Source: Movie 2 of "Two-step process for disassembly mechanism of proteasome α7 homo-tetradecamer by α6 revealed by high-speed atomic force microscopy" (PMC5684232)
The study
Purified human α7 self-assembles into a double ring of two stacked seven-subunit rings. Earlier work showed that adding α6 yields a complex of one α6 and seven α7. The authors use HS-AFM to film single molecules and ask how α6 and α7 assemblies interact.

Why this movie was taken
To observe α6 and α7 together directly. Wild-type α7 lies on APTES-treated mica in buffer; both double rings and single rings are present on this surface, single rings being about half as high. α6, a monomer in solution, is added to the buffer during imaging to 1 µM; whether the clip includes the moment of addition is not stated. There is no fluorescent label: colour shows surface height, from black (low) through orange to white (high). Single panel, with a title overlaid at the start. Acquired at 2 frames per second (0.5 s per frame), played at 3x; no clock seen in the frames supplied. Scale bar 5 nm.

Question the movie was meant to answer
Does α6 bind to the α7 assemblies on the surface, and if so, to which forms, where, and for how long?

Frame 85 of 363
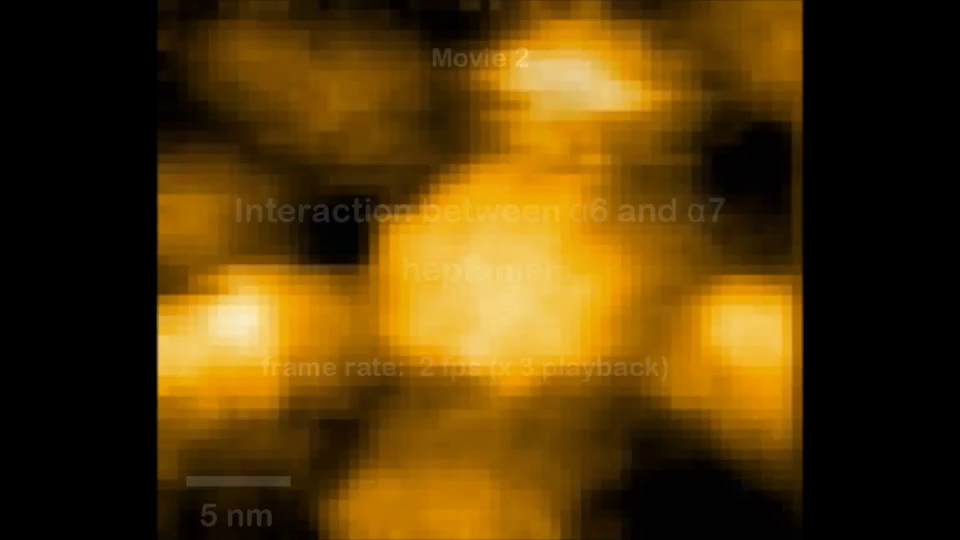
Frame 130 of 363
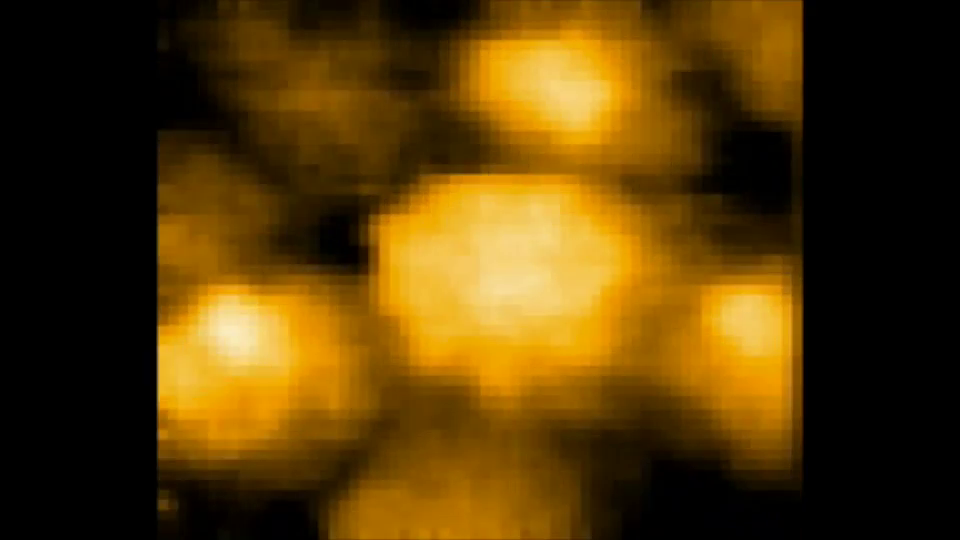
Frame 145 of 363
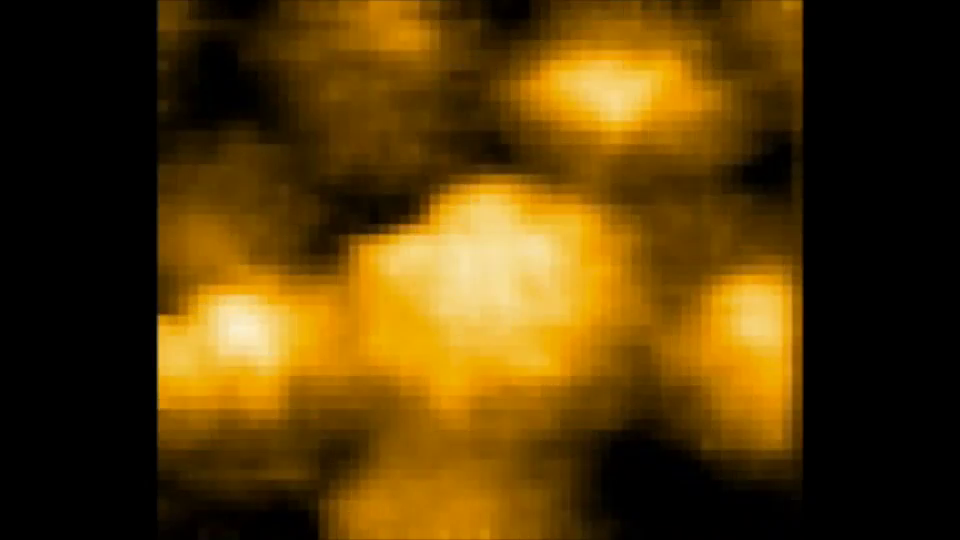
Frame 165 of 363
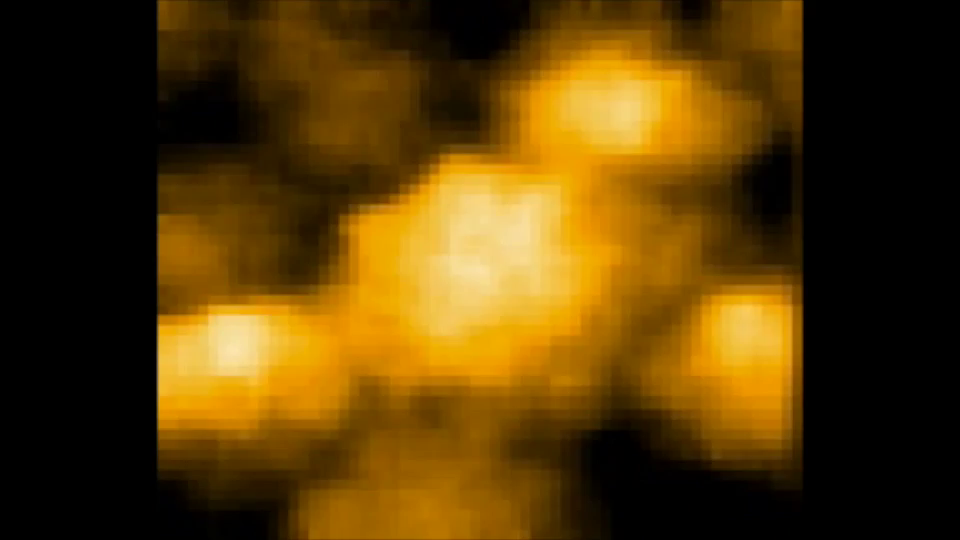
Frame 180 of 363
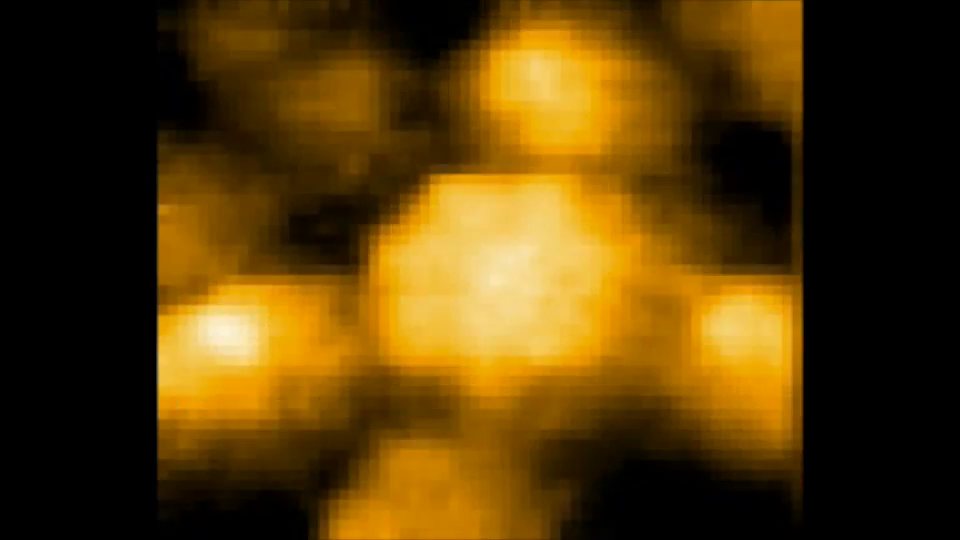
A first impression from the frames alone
Two kinds of occupancy on one ring: a tall wandering cap, then lower pore-centred bumps. Seen: from frame 85 to about 264 the ring carries a cap about as tall as the central particle, 5 to 9 nm across, which shifts and changes shape. After release, the visits near frames 278 and 299 and from the 320s to the end are narrower bumps that rise roughly half as far above the rim and stay close to the pore. The last one is stable for at least 4 s, so low height is not just a sign of a fleeting visit. Inference: α6 may have at least two binding modes, a loose one on the exposed face and a deeper one in the pore, perhaps successive steps toward the 1:7 complex. Different molecules, two α6 in the cap, or levelling and tip effects are alternatives. Only four visits on one ring were seen.

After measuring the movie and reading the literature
One protein ring carries two heights of guest
On one filmed proteasome ring, a tall shifting guest stayed 18 seconds and was followed by three lower, smaller guests; a few rings in two other movies also change height while occupied, but whether this is one protein seated two ways or one protein versus several cannot be told.

What cannot be settled comes first. The objects carry no label, the raw heights are not supplied, and the test that the reader asked for, two height clusters across many rings, came out as a broad spread.

What is seen is solid on one ring. A tall cap occupies an open alpha7 ring for 36 scans, about 18 s, then leaves it bare. Three lower visits follow: two of 1 s and one of at least 4.5 s. After rescaling each scan on the rest of the field and subtracting the same ring's bare-pore image, the cap rises 0.51±0.04 and the bumps 0.37±0.03 and 0.32±0.03; widths are 5.3 against 3.6-3.8 nm and volumes 8.2 against 2.6-2.7. Single-scan heights just touch; widths and volumes do not. In the control measurement the ring changes by 0.54 rim heights while the central and lower particles change by 0.03 or less; two other references drift by -0.12 and -0.31, opposite to the ring. A display or tip artefact is therefore unlikely.

Elsewhere it is a minority behaviour. Automatic segmentation finds two bound levels in 3 of 14 rings in Movie 4; in Movie 3 it flags 8 of 20, of which I trust 2. One Movie 4 ring is graded rather than two-valued, with almost no volume gain between its middle and top levels. The settled ring in Movie 1, without alpha6, shows no such step.

Two mechanisms remain close. Scaled to the published 9 and 4.5 nm ring heights (Fig. 1h), the bump stands about 2.5 nm above the rim, the published value for bound alpha6, and the cap about 5 nm. With threefold volume, that favours more than one alpha6 in the cap, and a minor alpha6 dimer is on record. But the cap comes and goes whole, wanders, and would be broadened by the tip, as a single unseated alpha6 would. No 2:7 complex was described in the passages I read. Successive steps toward the 1:7 complex are not supported: the cap left to bare, and Movie 4 rings show mixed orders.

The source paper displays both objects in Fig. 2a, the cap arrowed at 2.5 s and the bump unmarked at 30 s, but reports a single rise and analyses dwell times only. What is left as new is that occupants of at least two sizes are pooled. The cap's stay also far exceeds the 0.22 s early lifetime, although other stays of about 9-11 s occur in Movie 3. Raw height traces would decide it.

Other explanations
1. One alpha6 in two seatings, loose on the face or in the pore (reader; ~35%). For: cap wanders more, arrives and leaves whole; the (330,103) height rise without volume gain. Against: 3x volume in Movie 2, about 2.3x in Movie 4 rings (203,123) and (265,98). As ordered steps to the 1:7 complex it is not supported: Movie 2 cap leaves to bare; (330,103) goes low-bare-low-tall-low; (203,123) tall-bare-tall-low.
2. One state with graded pose or ring-to-ring variation (~10%). For: pooled heights continuous; (330,103) shows 1.16-1.22, 1.42 and 1.70, graded rather than two-valued; Movie 3 ring (130,197) 'low' level 1.30 equals the 'tall' level 1.29 of ring (346,66). Against: no overlap in width or volume in Movie 2.
3. Other cargo, e.g. alpha7 fragment or contaminant in the cap (~12%). For: 18 s against a published early lifetime of 0.22 s. Against: Movie 3 has other stays of about 90-115 scans.
4. Levelling, colour or tip artefact (~3%). For: right particle drifts -0.31, upper-left -0.12. Against: central and lower references stable; order survives three palette models.

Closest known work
Nearest: PMC5684232 (opened, source): alpha6 in the open pore, single 2.5 nm rise, binding reinforced with time. Left as new: two sizes of occupant on a ring, unmeasured there. PMC4677347 (opened by passages): 1:7 complex, alpha6 position uncertain, minor alpha6 dimer, aggregation tendency; no heights on rings. PMC6539845 (opened by passages): single-ring mutant binds alpha2/4/6 as 1:7; single ring ~4 nm, double ~9 nm; no 2:7 in passages read, which speaks against a stable two-alpha6 cap. PMC8123668 (opened by passages): cryo-EM of the double ring, no alpha6-bound structure in passages read. PMC7496922 (search opening only, not opened): tip can disrupt weak binding in HS-AFM.

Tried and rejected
Per-scan display rescaling: present (0.97-1.08), corrected, works against the effect. Palette kink: ratios change, order kept. Tip change: not supported by central and lower particles, though right and upper-left particles drift. Duplicate frames: one frame per scan. Two global clusters: not shown; pooled heights broad, rim pixels contaminate below about 0.6. Eye-chosen segments replaced by automatic segmentation, whose Movie 3 count of 8/20 I reject as inflated. Ordered pathway from tall to low: contradicted by Movie 4. Absolute nm are estimates: no height bar in this movie, black level clipped. Movie 1 control is one ring only.

